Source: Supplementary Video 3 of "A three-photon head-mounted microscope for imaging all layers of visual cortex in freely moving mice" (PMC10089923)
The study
The authors build a 2-g three-photon microscope with remote focusing, worn on the head, and use it to record neuronal activity in the visual cortex of mice exploring a linear track.

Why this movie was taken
It shows one recording from a layer 6 population in a freely moving mouse in three forms. Neurons express the calcium indicator jGCaMP7f (green, brighter when calcium rises), delivered by a Cre-dependent virus in mice with Cre in cortical layers 4 and 6. Top, left to right: raw data, three-frame rolling average, data denoised with DeepCAD. Bottom: fluorescence traces from the data in the same column, for six neurons marked by coloured circles; circles beside the traces give the matching colours. A vertical red line crosses the traces, apparently marking the current time. Shown in real time; acquisition was 10.6 frames per second, laser power 45 mW. Trace scale bars: 200% ΔF/F0 and 20 s. No image scale bar; the field is up to about 300 µm wide.

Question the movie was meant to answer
How does the fluorescence of individual neurons change over time, how steady is the image, and how do the three versions compare?

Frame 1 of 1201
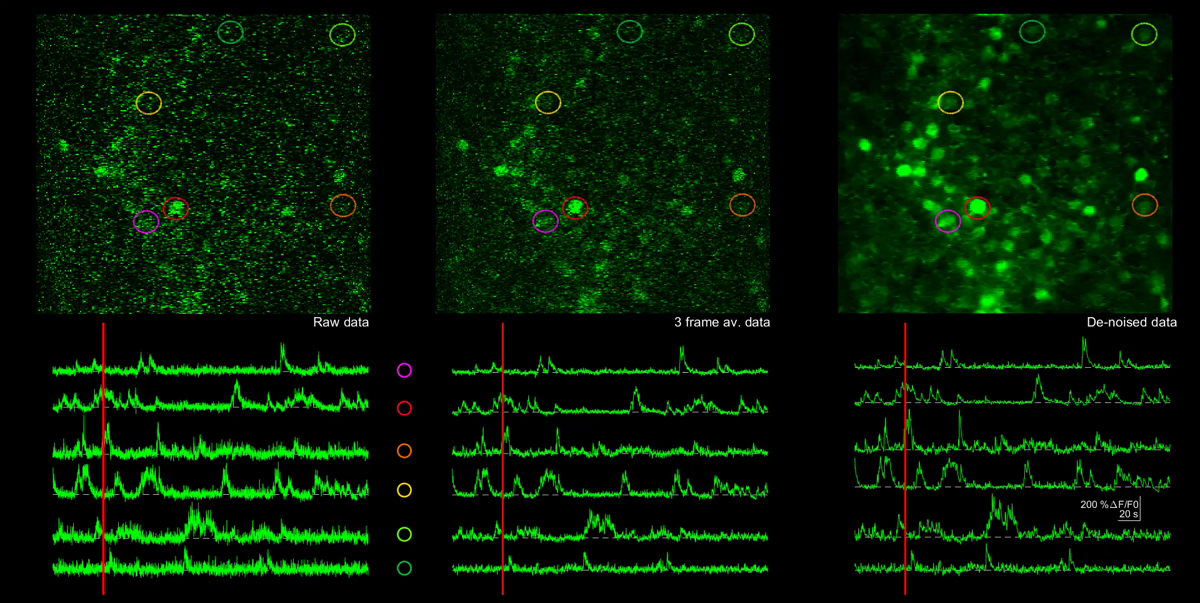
These are layer 6 neurons of visual cortex, the deepest cortical layer, in a mouse free to move. Many layer 6 excitatory cells are known from other work to project to the visual thalamus or to other cortical layers, adjusting the gain of visual responses; the labelled cells here cannot be assigned to one of these types. When a neuron spikes, voltage-gated channels admit calcium, which binds jGCaMP7f and raises its fluorescence. The signal rises quickly, then decays over hundreds of milliseconds as calcium is cleared and unbinds, so bursts sum into larger, longer transients. The recording tests whether individual cells can be followed at this depth while the animal moves.

At the start the population is sparsely active: a few somata are bright among many dim ones. The second-trace neuron is the brightest of the six, and its trace is raised at the cursor, so its calcium is probably elevated by recent spiking. The third-trace neuron is still faint, just before a large transient, and the fourth sits dim between bursts. Brightness alone is ambiguous, since expression level and focus also differ between cells. Photon noise hides most dim somata in the raw data, whereas denoising reveals them; the brightest cells appear in all three versions.

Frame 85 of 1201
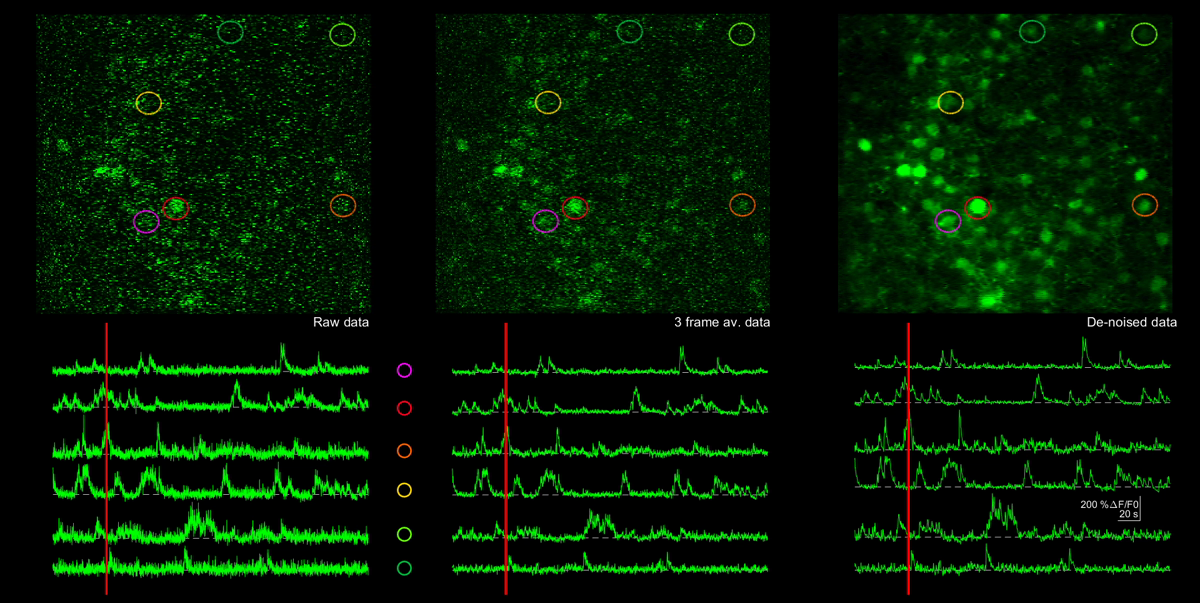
The third-trace neuron has entered its calcium transient. Its soma goes from faint to clearly bright early in the interval and stays bright through several seconds of cursor travel, as its trace climbs toward a peak. That outlasts the expected jGCaMP7f decay after a single spike, so the cell is probably firing repeatedly, with new calcium entry outpacing clearance. The second-trace neuron remains bright, while the fourth stays dim between bursts.

Unmarked neurons follow other time courses. One in the half of the field nearer the third-trace cell brightens as a ring and fades within about a second, the ring suggesting jGCaMP7f excluded from the nucleus. The bright cell beside the third-trace neuron dims by the end, while one of a touching pair brightens. Because neighbours change in opposite directions and the somata hold position, a common focus shift is an unlikely cause; cell-specific activity fits better. What drives it, visual input or movement, cannot be told here.

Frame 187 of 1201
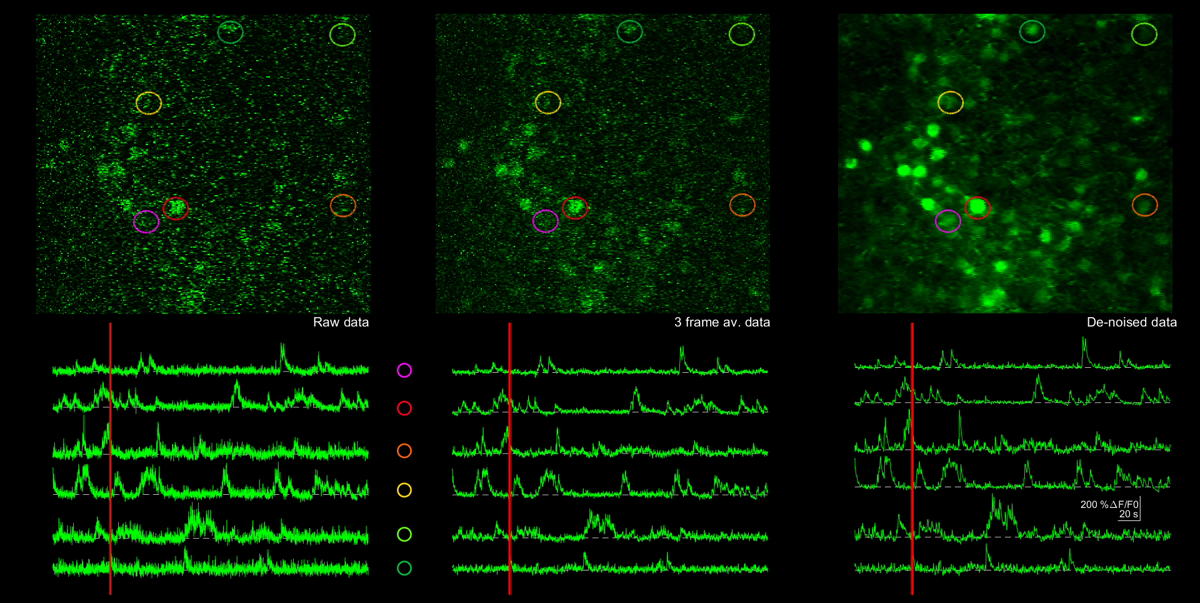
The third-trace neuron passes its peak and returns toward baseline while other layer 6 cells become active. Its soma is brightest early in the interval, then fades over roughly two seconds and is dim by the end. Calcium clearance has therefore overtaken entry, probably because firing tapered or stopped; the slow fall suggests a large calcium load or some late spikes. The bright cell beside it also dims, which could reflect shared input, although two cells cannot establish that.

Meanwhile the sixth-trace neuron brightens abruptly late, as its trace starts to rise. In the cluster near the first- and second-trace cells, one unmarked soma switches on at the start, another past midway, and a third, next to the first-trace cell, builds up more gradually. These staggered onsets argue for separate spiking histories.

The last few tenths of a second look different: several widely spaced somata brighten almost at once while the cells around the third-trace neuron lose signal. Simultaneous bursts are possible, but a small depth shift, moving some cells into the optical section and others out, fits at least as well. The second-trace soma stays bright, though display saturation could hide a modest decline, and the fourth remains dim.

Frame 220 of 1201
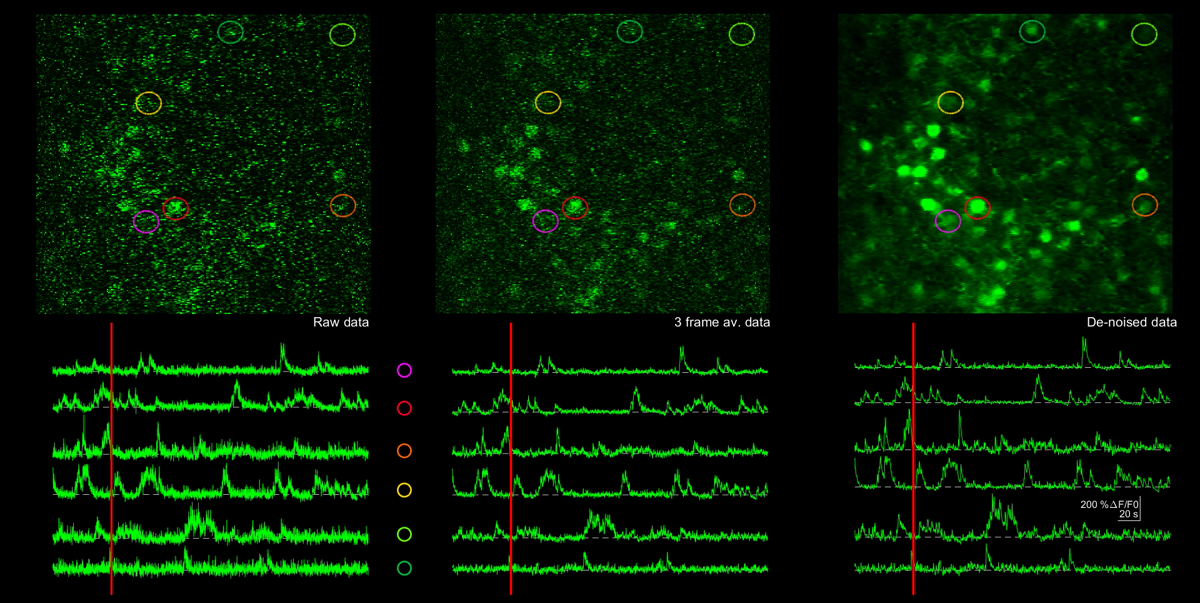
The layer 6 field changes briefly as a whole, on top of separate calcium transients. In the first half of this one-second interval the third-trace neuron, the cell beside it and a soma between the fifth- and sixth-trace cells dim together, while scattered somata and an elongated profile next to the second-trace neuron stay raised. By the end much of this has reversed: the cell beside the third-trace neuron doubles in brightness within about half a second and the elongated profile weakens. A fresh burst could lift one cell that steeply, but so coordinated an exchange is better explained by a small depth shift, perhaps from a head movement, that exposes neighbouring structures in turn. The third-trace neuron also brightens slightly as its neighbour returns, so this event says little about whether the pair fires together.

Between the second- and third-trace cells, one unmarked soma dips and then climbs well above its starting level, which suggests real calcium entry in addition to any shift. The rounder cell near the first-trace neuron stays bright, and the sixth-trace neuron remains visible around its small peak. The second-trace soma barely changes although its trace is falling, probably because the display is saturated. The fourth is still dim.

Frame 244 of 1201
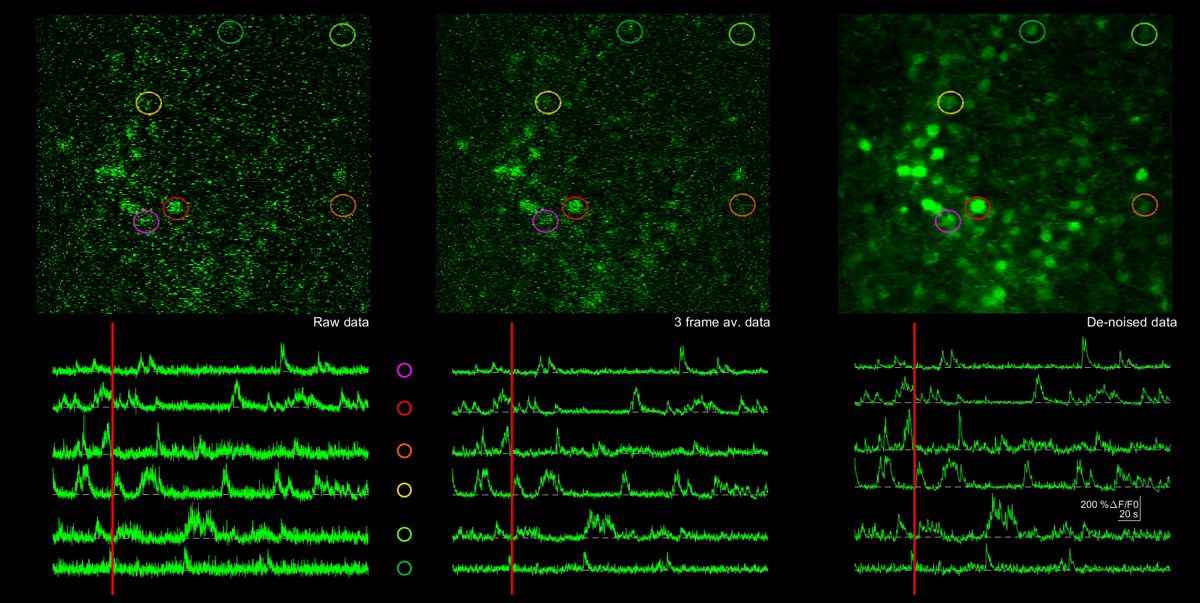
Individual layer 6 cells turn over while signal rises and falls across the whole field. Diffuse fluorescence climbs for about the first half of this 0.8-s interval, then drops by roughly a tenth within a few tenths of a second, in dim and bright structures alike. Shared activity in dendrites and axons could contribute, but so uniform a change may equally reflect excitation or light collection varying as the animal moves.

Against that background the sixth-trace neuron dims as the cursor passes its small peak, so clearance now exceeds calcium entry, and the third-trace neuron sinks further. Several scattered somata beyond the first- and second-trace cells also fade. Not every cell is winding down: one soma among that scattered group switches on and about doubles, and a small soma on the outer side of the first-trace cell brightens too, as expected if they spike independently.

The soma beside the third-trace neuron holds its brightness until the last moments and then eases. The fourth-trace neuron becomes slightly more visible; its trace is about to rise, so this may be the first calcium entry of its next transient, though the change is small. The touching pair stays bright, while the second-trace soma begins to dim in the raw data.

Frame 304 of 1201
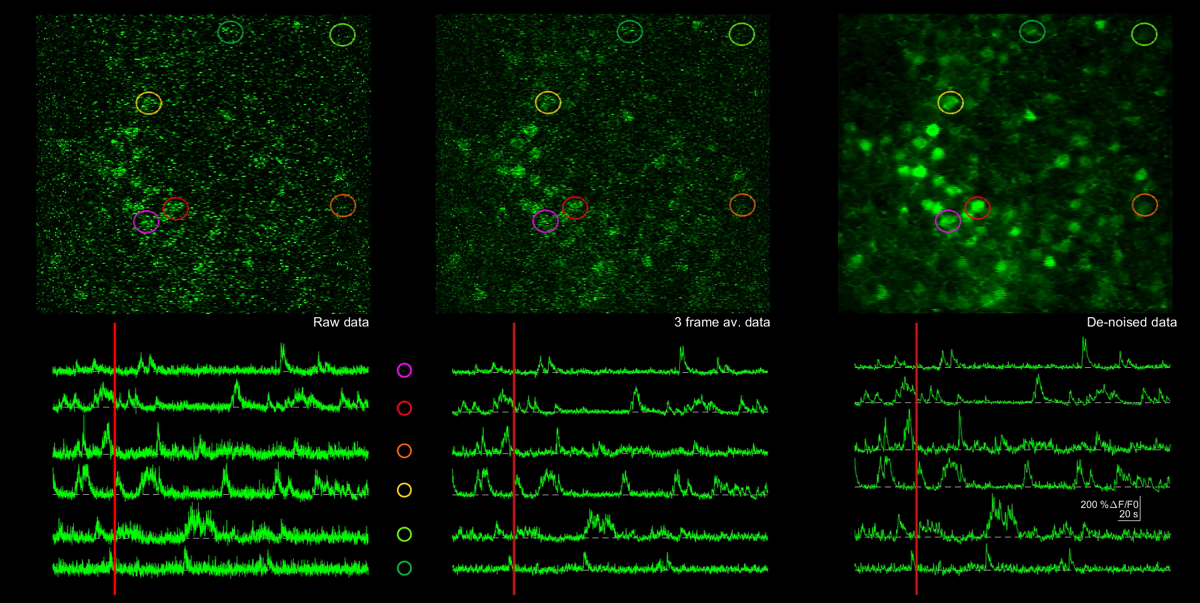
The active layer 6 population is turning over: early responders are clearing their calcium while other cells begin new transients. The fourth-trace neuron stays dim for most of the roughly two seconds of cursor travel, then brightens steeply at the end as its trace rises. Such an abrupt onset fits a burst of spikes opening calcium channels. Because the cell stayed dim after its slight brightening in the last note, that change was probably noise rather than the start of this transient.

The outer member of the touching pair fades gradually from near saturation while its partner stays bright, so even adjacent cells follow different firing. An unmarked soma between the pair and the fourth-trace neuron brightens and stays bright, and two somata beyond the second-trace cell build up. The second-trace neuron finally dims visibly as its trace nears baseline, supporting the view that saturation hid its decline. An irregular profile between the fourth- and third-trace cells also appears midway and persists, perhaps a soma with part of a dendrite. These opposite changes in cells that hold position favour separate spiking histories over a focus shift.

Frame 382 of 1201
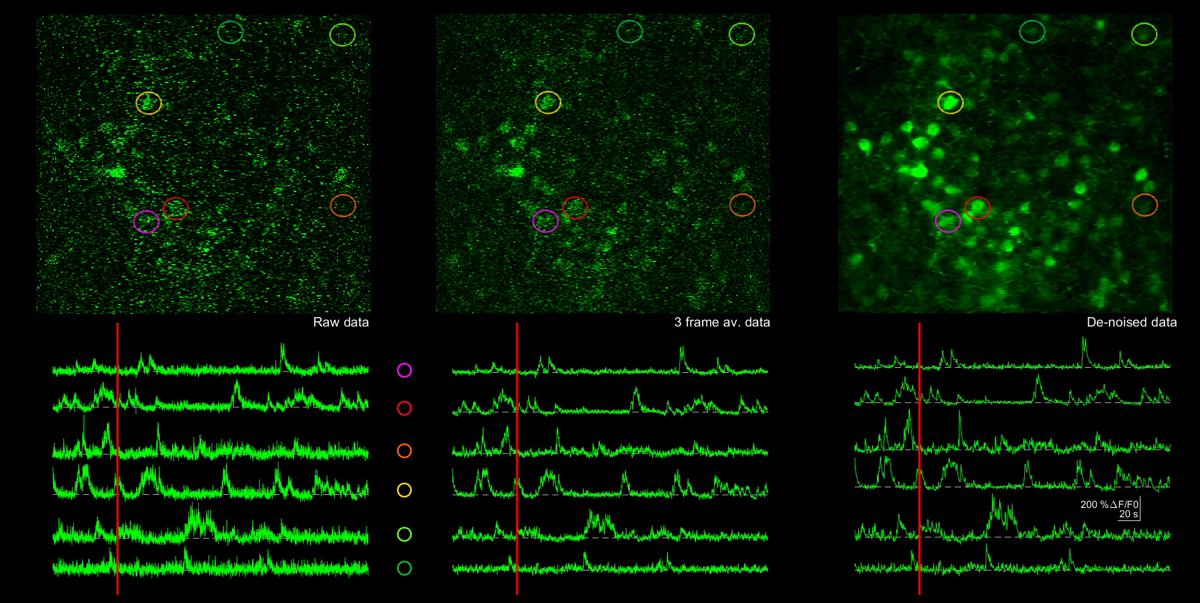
The fourth-trace neuron's transient unfolds in two steps, suggesting renewed spiking before its earlier calcium load has cleared. Its soma becomes bright, eases slightly, then grows much brighter at the end, as the cursor reaches the trace's narrow peak.

Elsewhere, active cells keep changing over. The member of the touching pair that had stayed near saturation becomes intense enough to stand out in the raw data, so calcium entry exceeds clearance, while its partner goes on fading. Between this pair and the fourth-trace neuron one soma switches on late as another declines, and the irregular profile toward the third-trace cell fades. The soma beside the third-trace neuron dips, then rises in two steps and stays bright, while the third-trace cell remains dim: here the two neighbours clearly do not fire together. Near the end the fifth-trace neuron also starts to brighten, as its trace leaves baseline.

The second-trace soma is still conspicuous with its trace near baseline, so part of the brightness attributed earlier to spiking is probably strong jGCaMP7f expression or high resting fluorescence. The somata continue to hold position.

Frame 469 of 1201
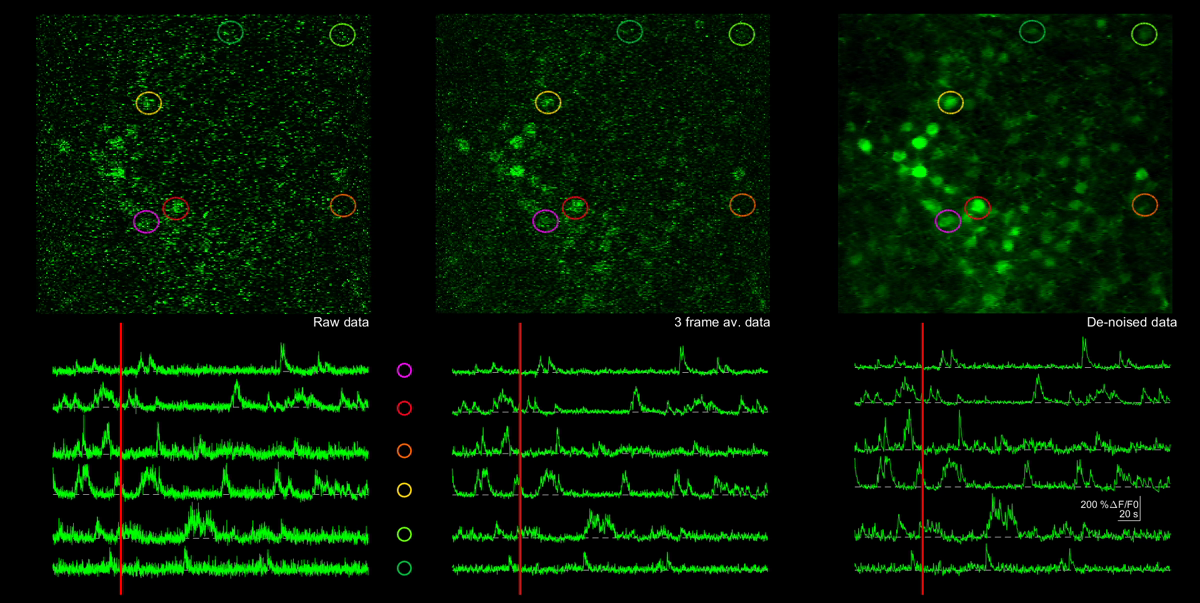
The second-trace neuron passes through a small calcium transient as the fourth-trace neuron clears its last one. The second-trace soma becomes distinctly brighter in the first half, then eases in the raw data by the end, as the cursor crosses a small peak in its trace. Because its resting fluorescence is already high, even modest spiking can push it toward saturation. The fourth-trace soma fades stepwise over about three seconds of cursor travel but remains visible, so jGCaMP7f is unloading with some calcium still bound, or a few late spikes are slowing the fall. The fifth-trace neuron settles on a low plateau well above its earlier level, which probably means sparse, repeated spiking.

Among unmarked cells, the soma beside the third-trace neuron peaks early and then declines, while the third-trace cell stays dim. Between the touching pair and the fourth-trace neuron one soma stays saturated, another recovers and only partly declines, and a third switches on only at the end. Several scattered somata beyond the second-trace cell dim meanwhile. Local shared input is possible in this cluster, but its staggered onsets argue against strict synchrony. The somata hold position.

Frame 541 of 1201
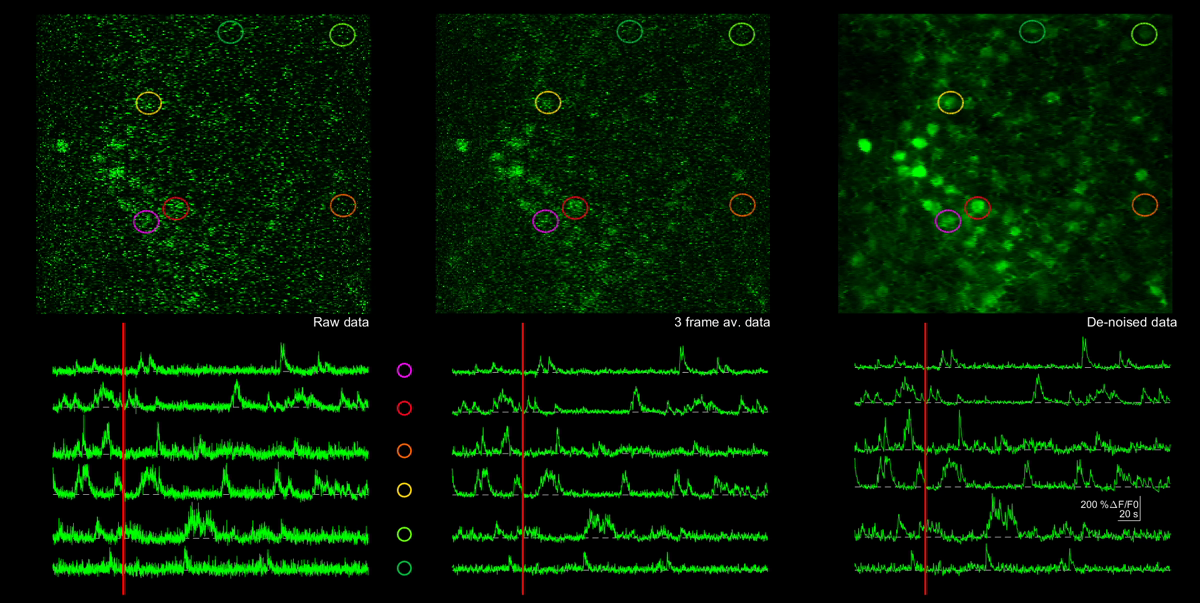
The layer 6 group is turning over again: one cell builds a strong calcium load while several others clear theirs. The unmarked soma on the side of the cluster farthest from the third-trace neuron brightens over about two seconds of cursor travel and stays intense, standing out even in the raw data. This probably reflects sustained spiking, with calcium entry outpacing clearance.

The late-onset cell between the touching pair and the fourth-trace neuron grows brighter still and remains bright to the end, so its spiking is sustained too. A neighbour on the fourth-trace side fades by mid-interval and only partly recovers. The fourth-trace soma continues to unload calcium, and the soma beside the third-trace neuron becomes faint in the second half. The second-trace soma dims as its small transient decays.

Diffuse signal across the field sinks by about a tenth and then recovers within the last second. It scales dim and bright structures almost equally, so changing illumination, light collection or shared neuropil activity could all contribute, and it may exaggerate some of the mid-interval fading. Opposite changes among individual somata still point to cell-specific activity.

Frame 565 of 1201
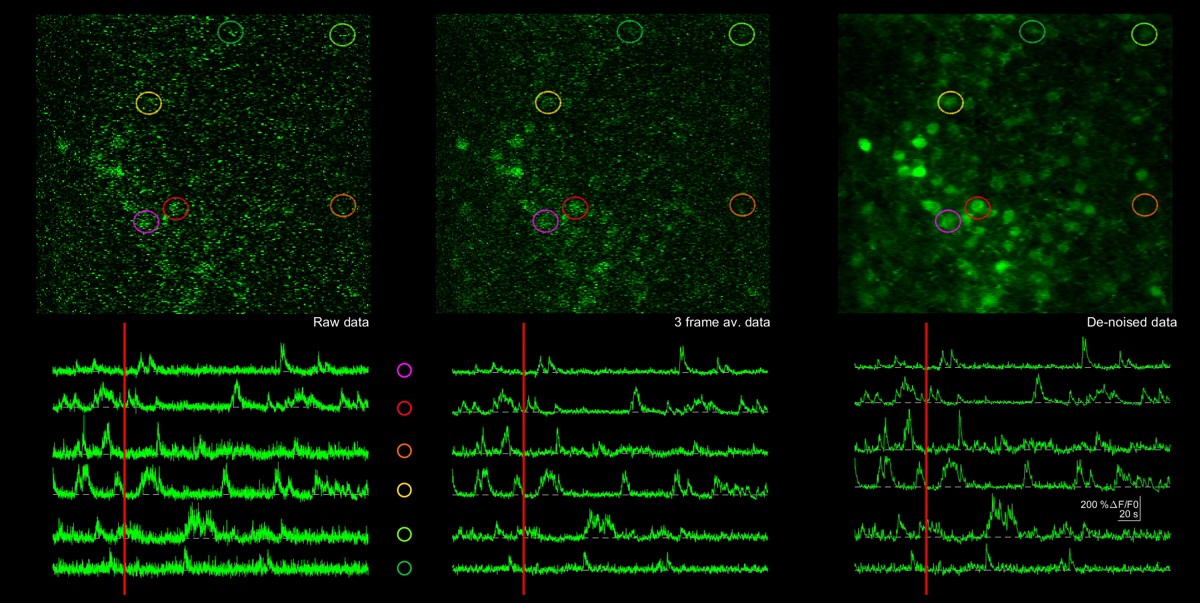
The layer 6 population is in a quieter phase: most changing cells are clearing calcium during the roughly 0.8 s of cursor travel. The intense unmarked soma on the far side of the cluster stays bright in the denoised view but loses prominence in the raw data, so its sustained spiking has probably eased and calcium removal is starting to win. Small somata between the touching pair and the second-trace neuron fade, as does the second-trace soma, whose next trace peaks are still ahead. The fourth-trace cell dims slightly further.

Diffuse signal between the cells also falls by a little under a tenth, so part of this shared dimming may come from a common drop in drive, a small focus change or less light reaching the detector. Not everything falls, however. A soma between the second- and third-trace neurons, nearer the third, starts to brighten, and one beyond the second-trace neuron gains as well, so at least two cells are probably still firing. The brighter member of the touching pair holds up, though saturation may hide a loss. The somata hold position, which rules out only a large sideways shift.

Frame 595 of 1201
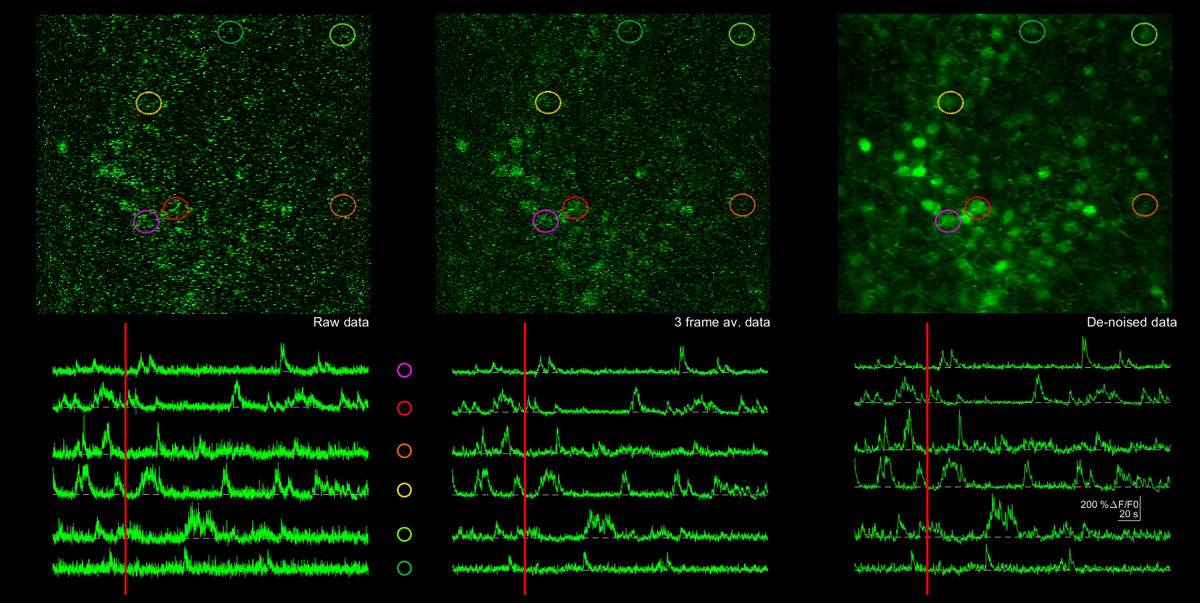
A layer 6 neuron between the second- and third-trace cells builds a new calcium transient. The soma, which began brightening in the last interval, rises in steps and is brightest at the end, enough to emerge in the averaged data. Stepwise growth fits repeated spikes letting in calcium faster than it is cleared. Another soma on the same side of the second-trace cell flares more weakly. The third-trace neuron and the cell directly beside it both remain dim, so this activity does not involve that pair.

Meanwhile the fourth-trace neuron fades slightly further as it unloads calcium, while the touching pair and the intense soma on the far side of the cluster change little. The second-trace soma falls to its dimmest so far, with its trace at baseline, and begins to recover only at the end. The fifth-trace neuron strengthens late within its low plateau.

Diffuse signal between somata rises across the field by about a tenth, perhaps from active dendrites and axons, although scattered background light or a small focus change could do the same. That would not explain one soma almost doubling while its neighbours hold steady, so cell-specific spiking fits this event best.

